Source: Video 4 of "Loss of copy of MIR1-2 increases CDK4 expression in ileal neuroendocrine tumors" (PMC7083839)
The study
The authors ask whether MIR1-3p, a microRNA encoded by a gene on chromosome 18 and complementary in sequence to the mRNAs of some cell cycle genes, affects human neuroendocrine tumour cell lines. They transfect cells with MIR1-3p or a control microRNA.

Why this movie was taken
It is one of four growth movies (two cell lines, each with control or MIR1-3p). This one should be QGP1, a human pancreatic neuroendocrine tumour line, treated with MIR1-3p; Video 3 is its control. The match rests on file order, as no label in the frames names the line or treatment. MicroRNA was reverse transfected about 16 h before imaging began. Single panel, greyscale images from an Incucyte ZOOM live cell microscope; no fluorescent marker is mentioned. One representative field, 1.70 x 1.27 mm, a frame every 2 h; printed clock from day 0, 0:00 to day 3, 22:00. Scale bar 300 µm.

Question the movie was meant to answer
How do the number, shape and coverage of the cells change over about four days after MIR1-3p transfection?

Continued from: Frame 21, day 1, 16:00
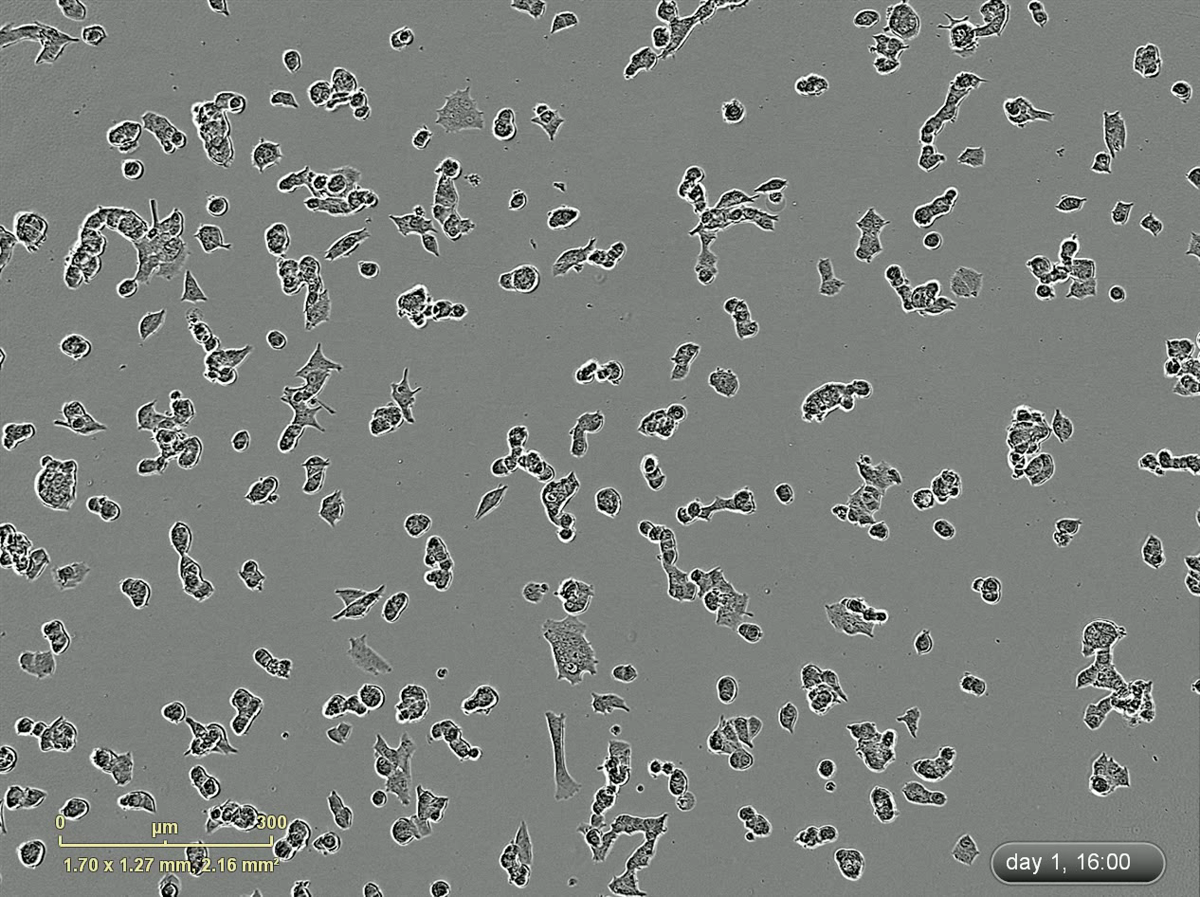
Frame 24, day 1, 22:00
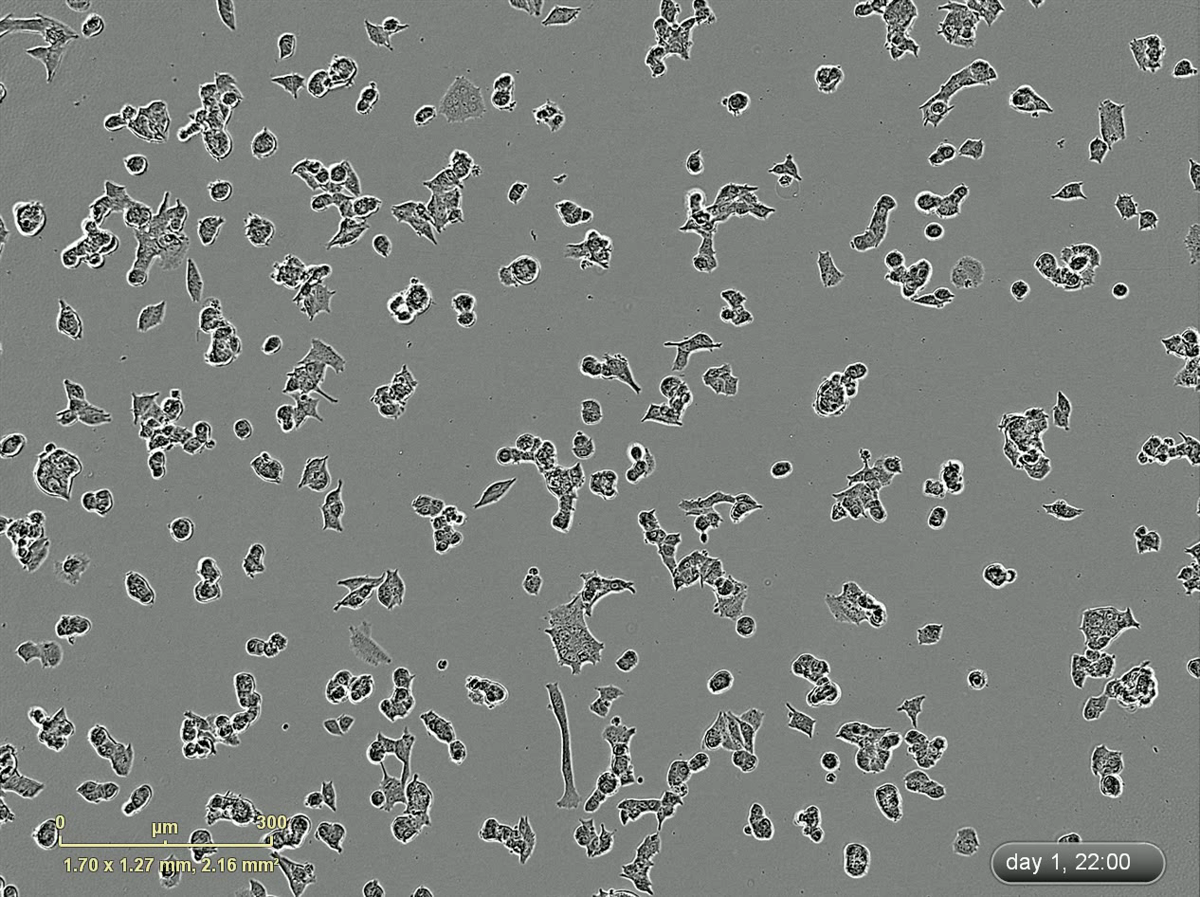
The cells are reorganising through pulling and reaching, and more of them now grip the plastic. The pinched neck from the last note breaks within 2 h. Its teardrop cell recoils into a round one, and the remaining piece shortens into an oval that later becomes two-lobed. This recoil fits a junction failing under tension, though late abscission would look similar.

Nearby, a spiky cluster joins a lobed chain and points an arm at a round cell, which is drawn into the group by the next frame. That order strengthens the idea that protrusions help cells find partners. A compact clump flattens against the broad sheet beneath it and extends a long arm, leaving anchoring through a spread neighbour possible but unproven. An oval cell also becomes pointed.

One thin cell becomes two small, flat neighbours, a possible division, although no rounded mitotic stage was caught. At about 62 h after transfection, coverage rises modestly, largely through spreading, with no wave of death.

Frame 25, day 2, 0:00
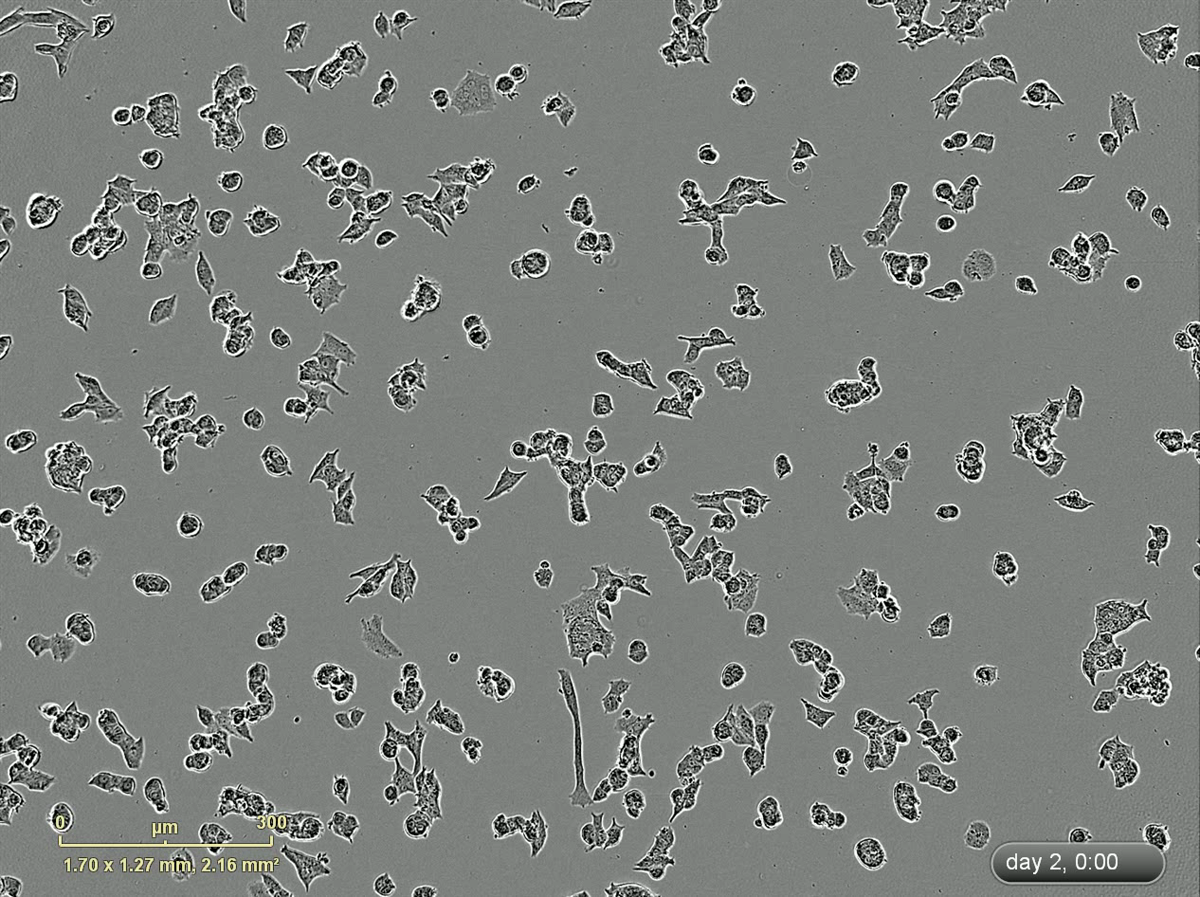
The cells are still switching between pulling into compact clumps and opening out, with little net gain in coverage at about 64 h after transfection. One of the largest bodies loses its smooth outline and pointed corners and becomes a mulberry of rounded lobes within 2 h. It is probably a clump whose members loosened from one another and from the plastic, although blebbing of a giant cell would look similar.

A pair of neighbouring doublets draws into one tight clump, while another cluster opens around a spread central cell that probably anchors it as compact members move apart. A spindle-shaped group touches its angular neighbour tip to tip, again suggesting that protrusions help cells find partners. Contact does not ensure spreading: a lobed clump reaches a thin, pale pair yet becomes a smoother oval.

A small, flat pair, probably the possible daughters noted earlier, stays distinct, which fits two cells without proving division. No clear mitosis or wave of death appears.

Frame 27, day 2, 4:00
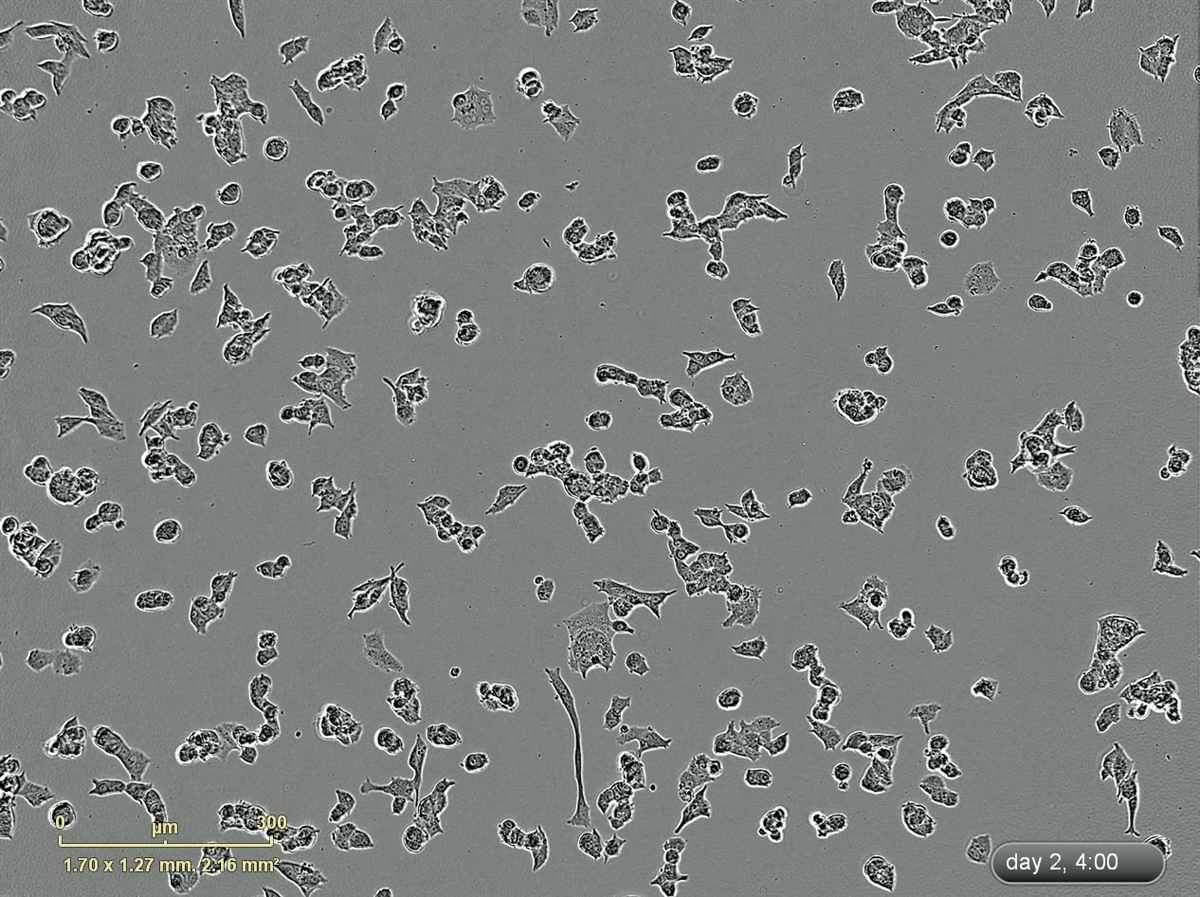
The cells are reaching further across the plastic while still swapping partners, and visible growth remains slight. One compact clump stretches progressively over 4 h into a tapered group with a long tail, and a tilted doublet opens and then flattens into an angular pair. These gradual changes suggest that integrin contacts build up over hours as actin-driven protrusion overcomes cortical tension.

Cell-cell adhesion extends chains too: a beaded chain stays linked to a cluster that bunches at its far end, and a flat cell links with a nearby oval one into an arch. Bonds also fail. A lobed clump's side chain first stands upright, then separates as a small, compact trio while the clump rounds up.

The thin, pale cells persist. The former star cell, a spindle since day 1, has now drawn out to about 230 µm from about 85 µm at day 1, 0:00, so its two ends must hold the plastic firmly while the middle stretches. One isolated round cell becomes oval and possibly two-lobed, which is too weak to call division. At about 68 h after transfection, there is no wave of death; slow cycling remains plausible, but coverage alone cannot establish it.

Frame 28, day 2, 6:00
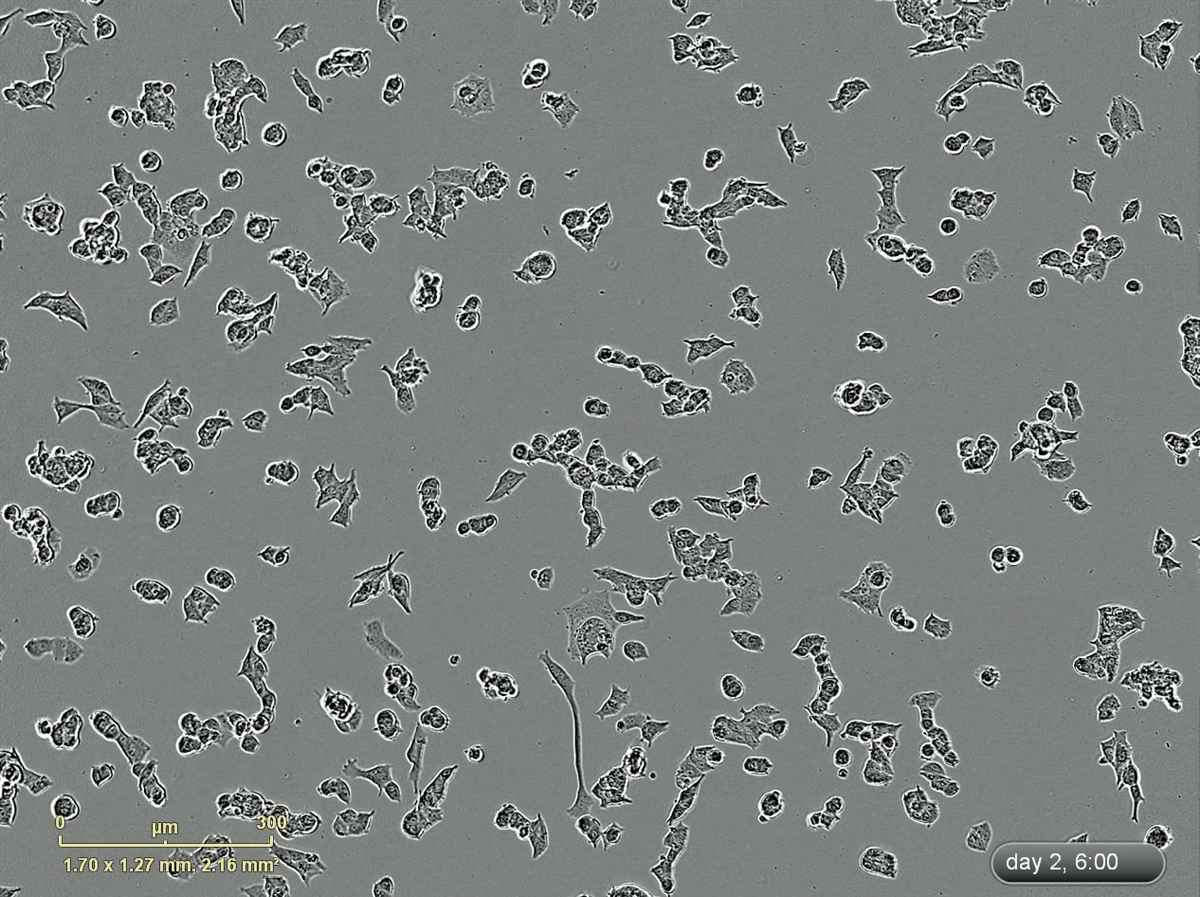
The cells keep breaking and remaking contacts, and each break changes how tightly the freed cells hold the plastic. The angular pair from the last note separates within 2 h: one part rounds into a compact, two-lobed body, while its partner flattens into a polygon. Losing one junction therefore gives opposite outcomes, probably because cells differ in integrin grip relative to cortical tension.

A side cell leaves a branched chain and shortens into a compact body, as the remaining members keep the neighbouring tapered group in line. Nearby, a doublet meets the end of another chain, where a formerly round member has become angular. Elsewhere, a rounded stalk end flattens into a broad foot, and a large smooth body with two neighbours becomes one rough, lobed clump, probably through loosening or regrouping.

The thin, pale cells and the very long spindle persist. At about 70 h, coverage rises little, with no clear division or wave of death; slow cycling remains possible but untested.

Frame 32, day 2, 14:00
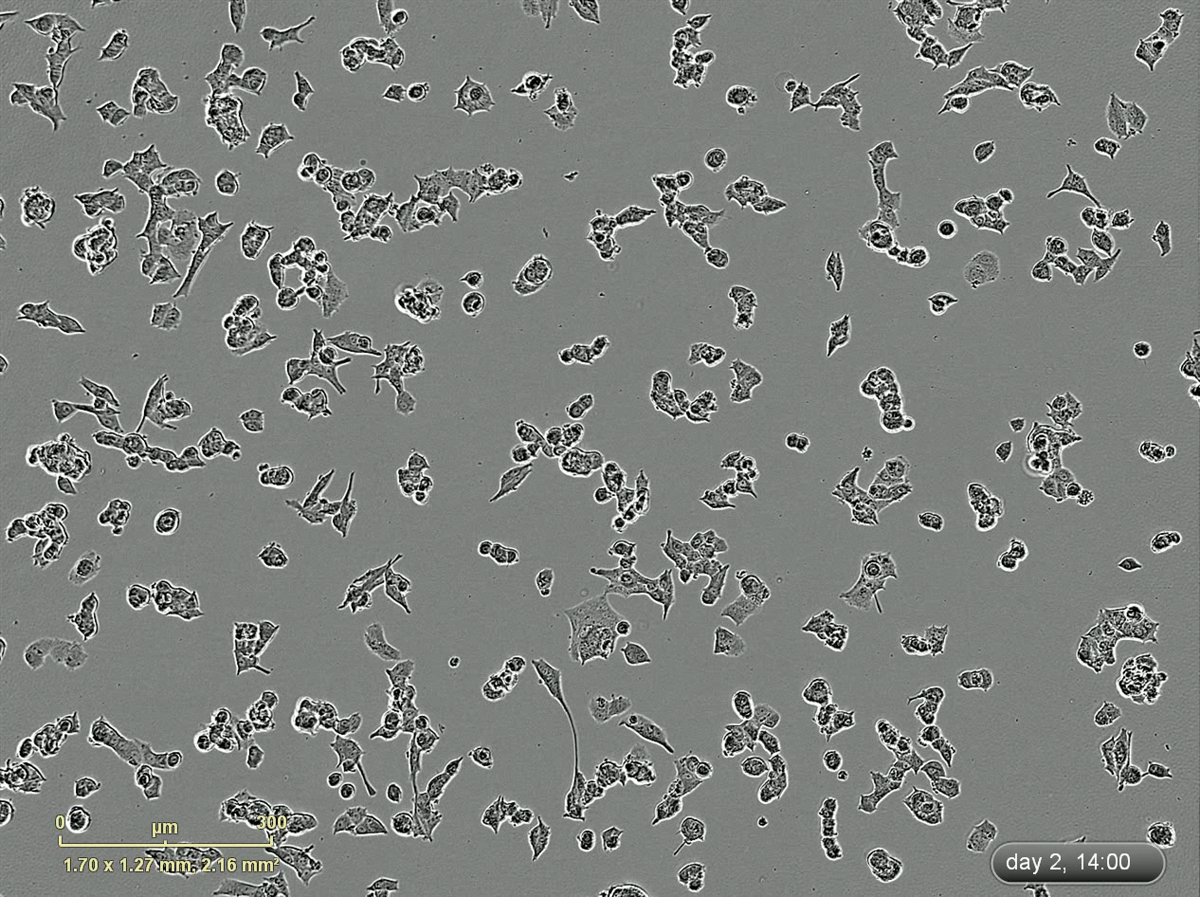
The cells are still loosening, regrouping and anchoring in turn, with only a slight gain in coverage at about 78 h after transfection. A branched chain sheds its lower arm within 2 h. The freed piece contracts, then meets a nearby spread group about 4 h later and stays on it, so fragments that lose one partner can move and find another. A vertical chain also snaps; its upper segment first bunches up, then turns angular and spiky, as expected if cortical tension acts at once while integrin contacts rebuild over hours. An isolated oval cell flattens into a thin polygon with no lasting neighbour, supporting independent late spreading.

The very long spindle joins its foot to the adjacent clump and keeps that contact. Conversely, a pointed cell beside the broad sheet rounds up and remains round for at least 2 h. Loss of adhesion seems likelier than mitosis, since no daughters appear, though the outcome is still open. A small, flat cell, already waisted and traceable to one isolated round cell with no neighbour seen to join it, now shows a cleft between two halves, so division is the likelier reading.

There is no wave of death. Coverage is 1.5 to 1.7 times its starting value, against 1.7 to 2.0 times in the control field, whose clusters are larger, rounder and more cohesive.

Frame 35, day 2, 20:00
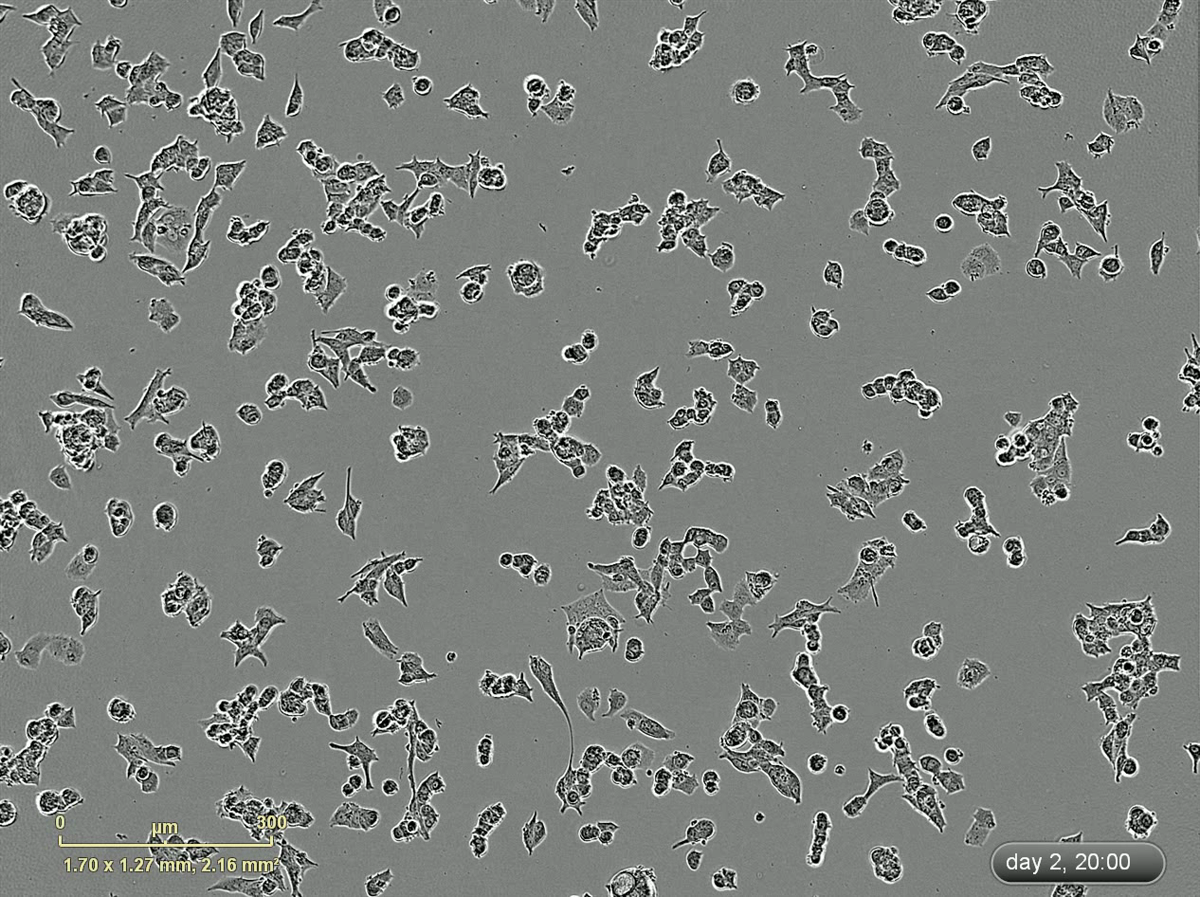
The cells are now using freed or opened-out members to link larger groups, though contacts still fail elsewhere. Near one edge, a compact, mulberry-like clump first touches the spread group above it, then opens and flattens within about 4 h, bridging that group to another below. Loosened junctions and new integrin contacts probably let it act as a connector.

Tension still breaks weak links. A spread, dumbbell-shaped group narrows behind its rounded end over about 4 h, then the end cell detaches and stays round while the rest contracts into a spiky sheet. A beaded chain splits; one part is absorbed by the neighbouring clump, the other reaches a compact cluster. A spiky pair separates, and one member keeps a long process.

The two halves of the flat, cleft cell noted last time move apart into two intact thin cells. They came from one isolated cell, so they are probably daughters and the best-supported division so far, although no rounded mitotic stage was caught and the time of cleavage is unknown. At about 84 h after transfection, coverage rises modestly, with no wave of death.

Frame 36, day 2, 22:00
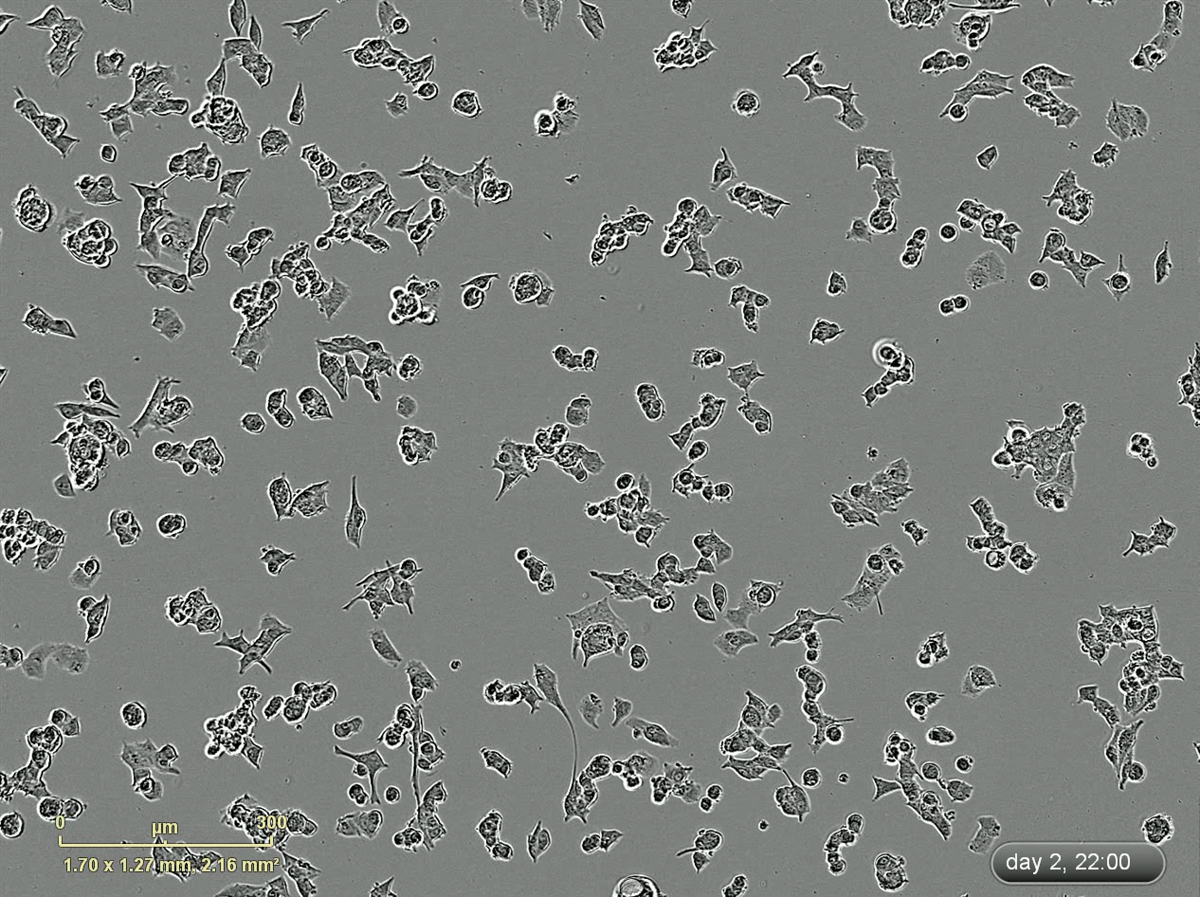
The cells are pulling hard on their shared contacts, and several groups part or thin where those contacts are narrowest. Around the large, thin cell near one edge, the upper group bunches into rounded lobes and stays joined to the neighbouring arm by only a fine strand. On the other side, the polygonal end cell leaves its chain, whose remaining middle stretches thin between broader ends. Cortical tension is probably drawing cell bodies in while surviving junctions and integrin contacts resist. A lobed cluster likewise splits into a doublet and a tapered oval.

New links offset these losses. A smooth oval becomes angular and meets its spiky neighbour, and the very long spindle now touches a cluster at its upper tip as well as one at its foot. One beaded chain regroups, and a member turns round and bright-rimmed; it may be detaching, dying or entering mitosis. At about 86 h after transfection, coverage hardly changes.

